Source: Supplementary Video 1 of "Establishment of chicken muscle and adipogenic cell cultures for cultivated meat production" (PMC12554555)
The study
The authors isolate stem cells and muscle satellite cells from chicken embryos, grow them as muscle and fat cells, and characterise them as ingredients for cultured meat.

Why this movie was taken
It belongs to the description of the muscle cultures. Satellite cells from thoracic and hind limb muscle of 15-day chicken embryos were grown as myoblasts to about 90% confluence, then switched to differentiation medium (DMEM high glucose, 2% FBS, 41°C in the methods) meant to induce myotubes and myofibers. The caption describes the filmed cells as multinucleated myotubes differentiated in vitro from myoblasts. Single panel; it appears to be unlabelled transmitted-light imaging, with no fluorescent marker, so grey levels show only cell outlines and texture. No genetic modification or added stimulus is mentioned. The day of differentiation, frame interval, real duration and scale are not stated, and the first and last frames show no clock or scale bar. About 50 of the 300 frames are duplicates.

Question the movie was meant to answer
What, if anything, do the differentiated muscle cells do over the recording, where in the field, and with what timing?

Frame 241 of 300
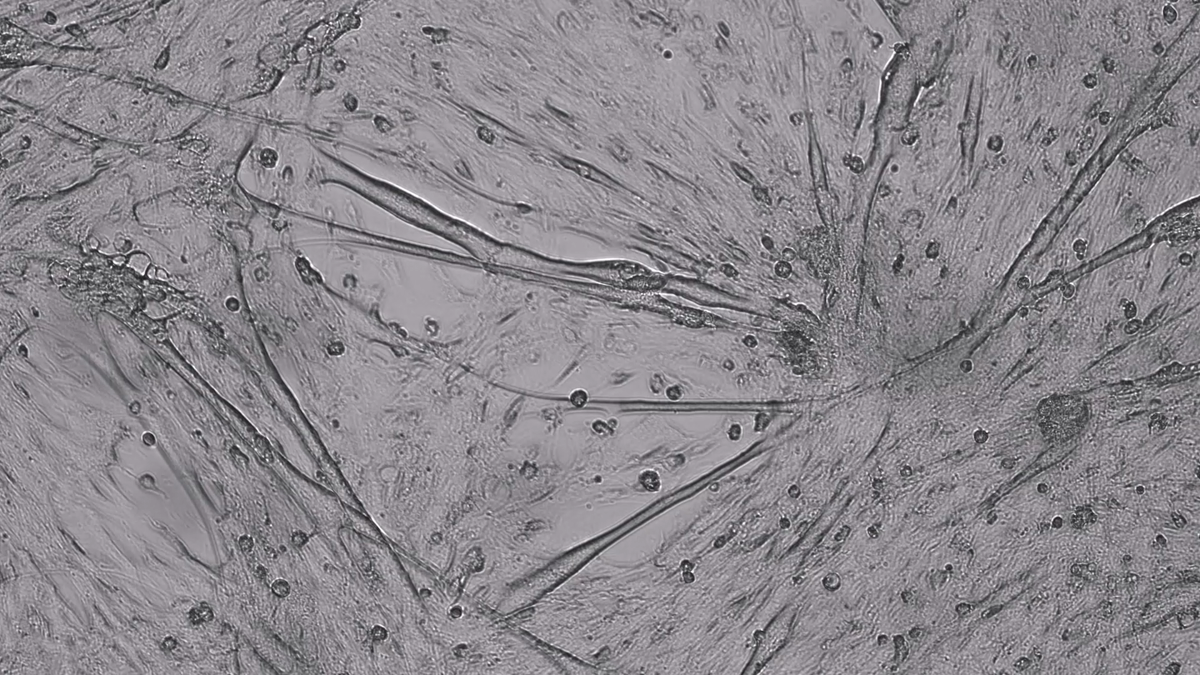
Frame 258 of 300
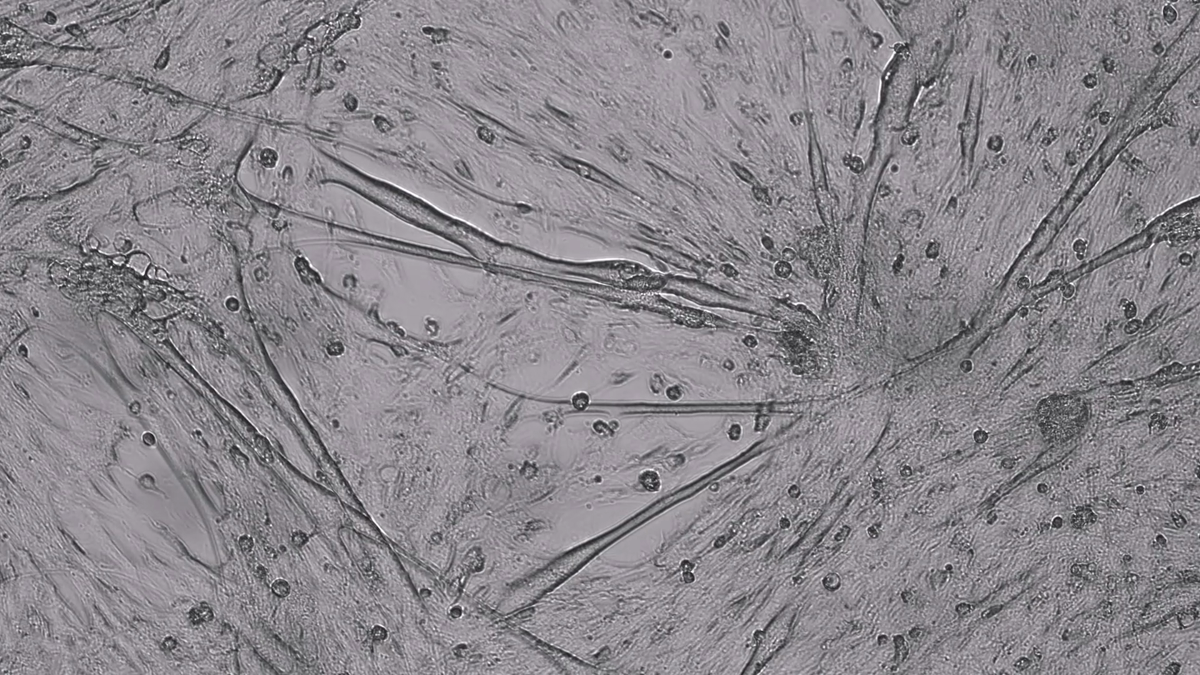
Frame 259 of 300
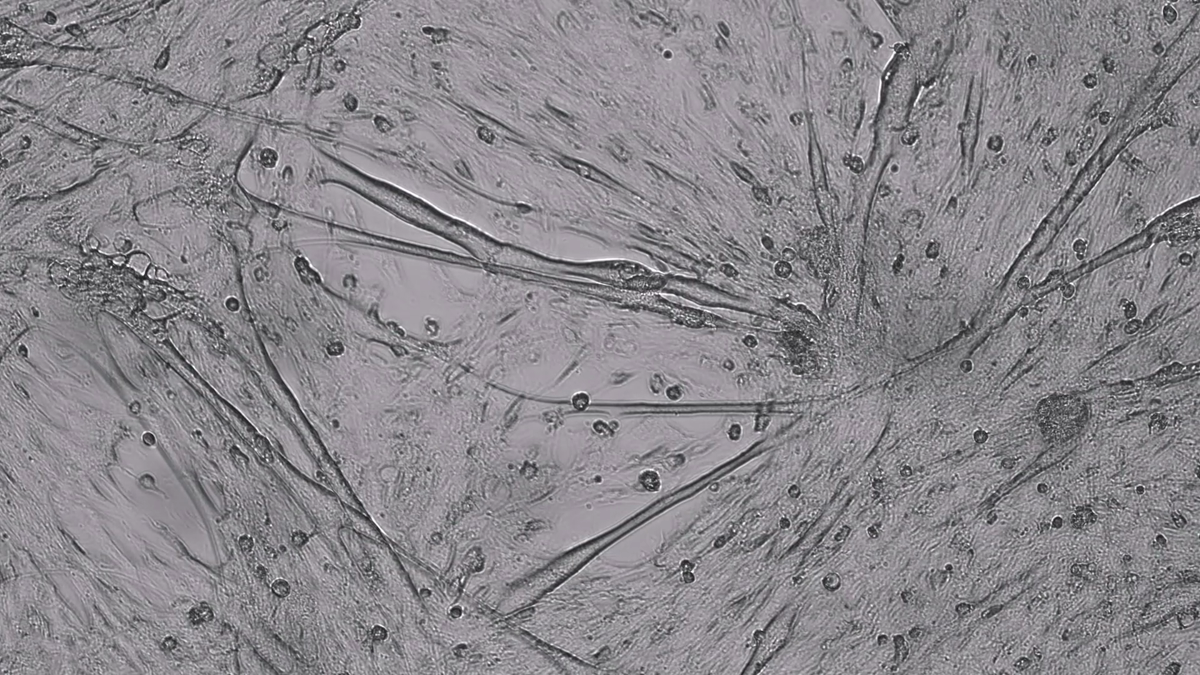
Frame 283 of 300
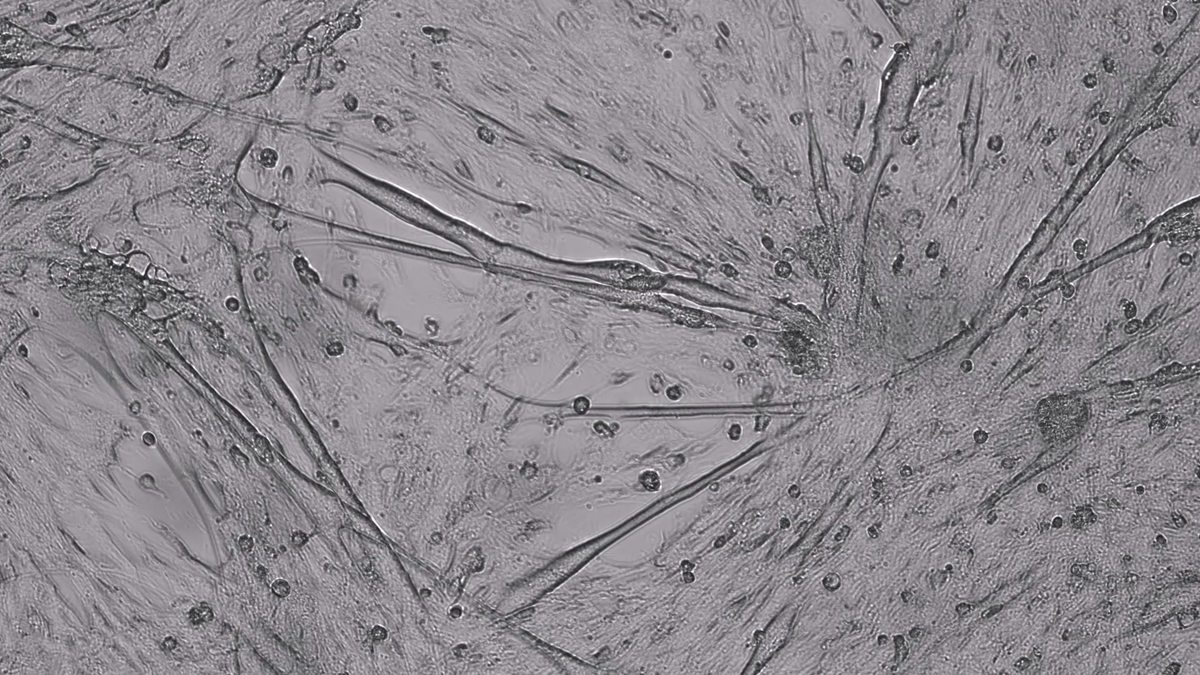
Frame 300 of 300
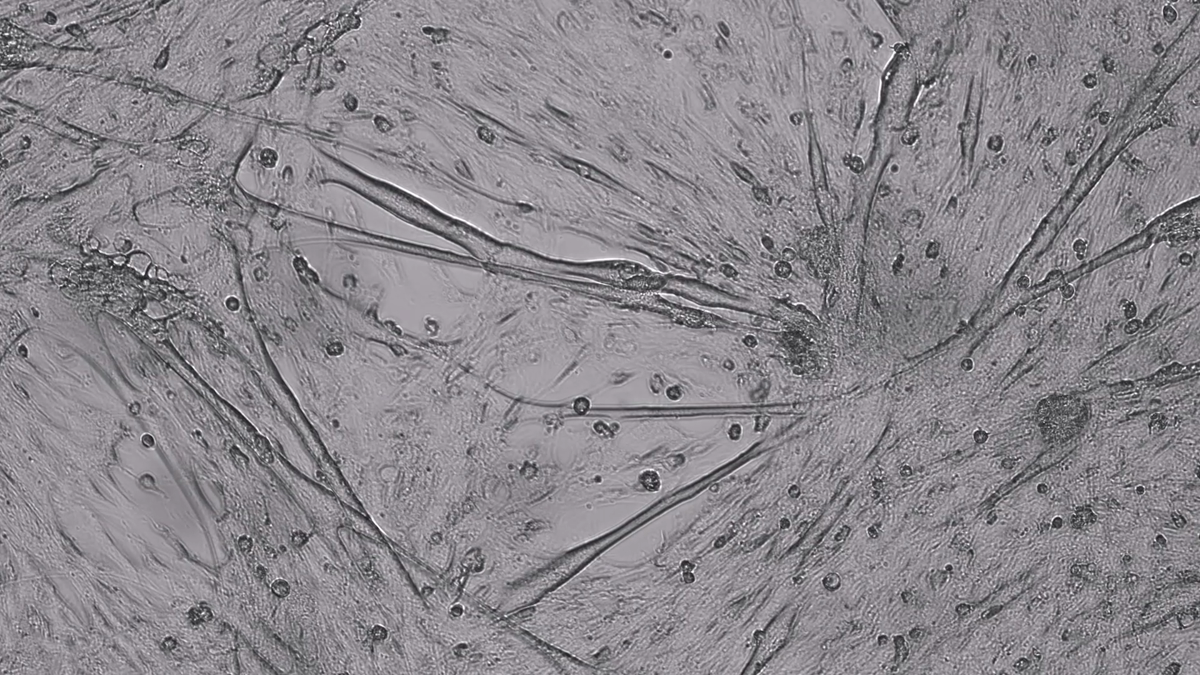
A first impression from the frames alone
A weak contraction seems to cross the network in order and bypass the thin tube. Seen, from frame-by-frame notes because the contact sheets are too coarse: movement begins near frame 289 across the gap, follows near 292-293 in the slender tube and the oblique tube's anchor, and reaches the far-side pair near 295-297. The thin tube lies between these sites and does not join. Established: embryonic myotubes can be coupled by gap junctions, and cells on a shared sheet can pull each other. Inference: a conducted or mechanically relayed event crosses several tubes, while the thin tube is uncoupled or still refractory about 60 frames after its own start. Independent tubes firing close together, or a small disturbance of the dish, would be simpler explanations. The event appears only once with an onset, and its displacements are small.

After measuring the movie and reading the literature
Weak contraction spreads across several cultured muscle tubes
In one video of chicken muscle cells, a weak contraction starts in the lower-left corner and further muscle tubes shorten about five frames apart, while a thin tube between them that twitches on its own schedule does not shorten; the order was recorded only once and its cause is unknown.

What limits the finding comes first. There is one movie and one recorded onset. The decay of a probable earlier event shows no matching order. No test of coupling can be run on grey-level images.

The event itself is real. The network is quiet until frame 288. The lower-left sheet and tube then move at 289-290, the left anchors and slender tube at about 291-293, the oblique tube's far anchor at 293 and the far-side pair at 296-298. A static patch moves no more than 0.04 px, against 0.4-1.3 px here. Timing is good to about two frames because the encoder refreshes and partly skips frames. It is not a clean wave: the bottom-right sheet moves early.

Of six tube gauges, four shorten. Two, the oblique tube (-1.3 px) and the upper far tube (-1.6 px), clearly exceed off-tube gauges beside them; local sheet strain accounts for a good part of the other two. The oblique tube shortens about five frames before the far tubes in 225 of 225 end placements, all measuring one event. Whether the lower-left tube precedes the oblique is unresolved. The slender tube lengthens by 0.5 px, so it is stretched rather than contracting, which corrects the first reader, as does the lower-left starting point.

The thin tube does not join: its length changes by 0.04 px. It has its own fast twitches at frames 91-92 and 228-229. Whether it is uncoupled or refractory cannot be told. At frame 1 it is shortened too, so bypass is seen in one of two events.

The movie opens with a similar pattern decaying. The same four gauges are shortened at frame 1, and twelve site vectors correlate at 0.95 with frame 300. Against this, all moving tiles including the thin tube's area give only 0.50, and the slender tube moves the other way. A repeated network contraction on a slower clock than the thin tube is likely, not shown.

Sequential contraction of coupled tubes with passive pulling is the best reading (60%); independent tubes firing close together remain possible (20%). The far tube does not lengthen before it shortens, which gives no support to a stretch trigger.

The caption reports rhythmic spontaneous contraction; the passages, figures and supplements checked hold no timing or spatial analysis. Propagating, synchronised activity among nerve-free myotubes is known electrically in mouse and rat. What is left is a mechanical, tube-by-tube example in chick. Longer recordings with repeated onsets, calcium imaging and cutting one tube would decide.

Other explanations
1. Independent tubes firing close together. For: one onset; the thin tube keeps its own clock. Against: the same 4 gauges are shortened at frame 1 and no network event occurs between about 30 and 288. About 20%.
2. Passive drag by one source in or beyond the lower left. For: slender tube lengthens 0.54 px; displacement falls toward the hub; sheet strain beside the lower far and lower-left tubes is -0.27 to -0.45 px on one side. Against as the whole: oblique and upper far tubes shorten 1.3-1.6 px while parallel gauges change <=0.13 px; other-side parallels fell outside the allowed area and were not measured. About 12% as the whole; certain as a part.
3. Compression delaying low-motion blocks. For: refresh jumps and partly skipped frames; many onsets at 293. Against: the oblique-far lag is about 4.7 frames, and peak speeds run 292-299. About 5% for the order.
4. Dish or stage disturbance. Against: static upper patch <=0.04 px; vectors and onsets differ by site. For: lower-left, lower-right and right background share one direction, so a local sheet pull is real. About 3%.
5. Thin tube refractory rather than uncoupled: cannot tell. It fired 60 frames earlier and was still drifting in its relaxing direction.

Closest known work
Nearest: PMC6190753 (opened): mouse primary myotubes on a dense electrode array synchronise after weeks; spikes cross the culture at about 0.2 m/s, in opposite directions on different spikes. Same: nerve-free myotube network with ordered spread. Differs: mouse, electrical. Left as new: tube-by-tube mechanical order in chick cultures, with one tube not joining, from one event.
PMC5095645 (opened): rat myotubes, concomitant bursts, estimated 150-200 cm/s, inferred electrical coupling, possibly by incomplete fusion; subthreshold potentials where neighbours are not driven to fire. Same: coupled tubes, and an account of a silent tube. Differs: rat, electrical.
PMC8173222 (opened): review; spontaneously contracting chick myotubes known; no ordered spread in the passages read.
PMC7411013 (opened): C2C12 spontaneous contractions 'more concerted' on softer gels, not analysed.
The 10 searches returned no paper whose title or opening describes this mechanical order in chick myotubes; older paywalled work is outside the search.

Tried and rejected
Tile tracking without high-pass filtering was disturbed by drifting out-of-focus shadows; replaced by high-passed tracking. A second onset of the network pattern between 46 and 285: none. Thin-tube twitches as driver of the network pattern: no (r = -0.10, 0.01), though they tug slender, oblique and far tubes by 0.1-0.26 px. Same order in the opening decay: no. Lower-left tube before oblique tube: unresolved (157/225). Stretch of the far tube before shortening: not seen. Speed in physical units: not claimed.

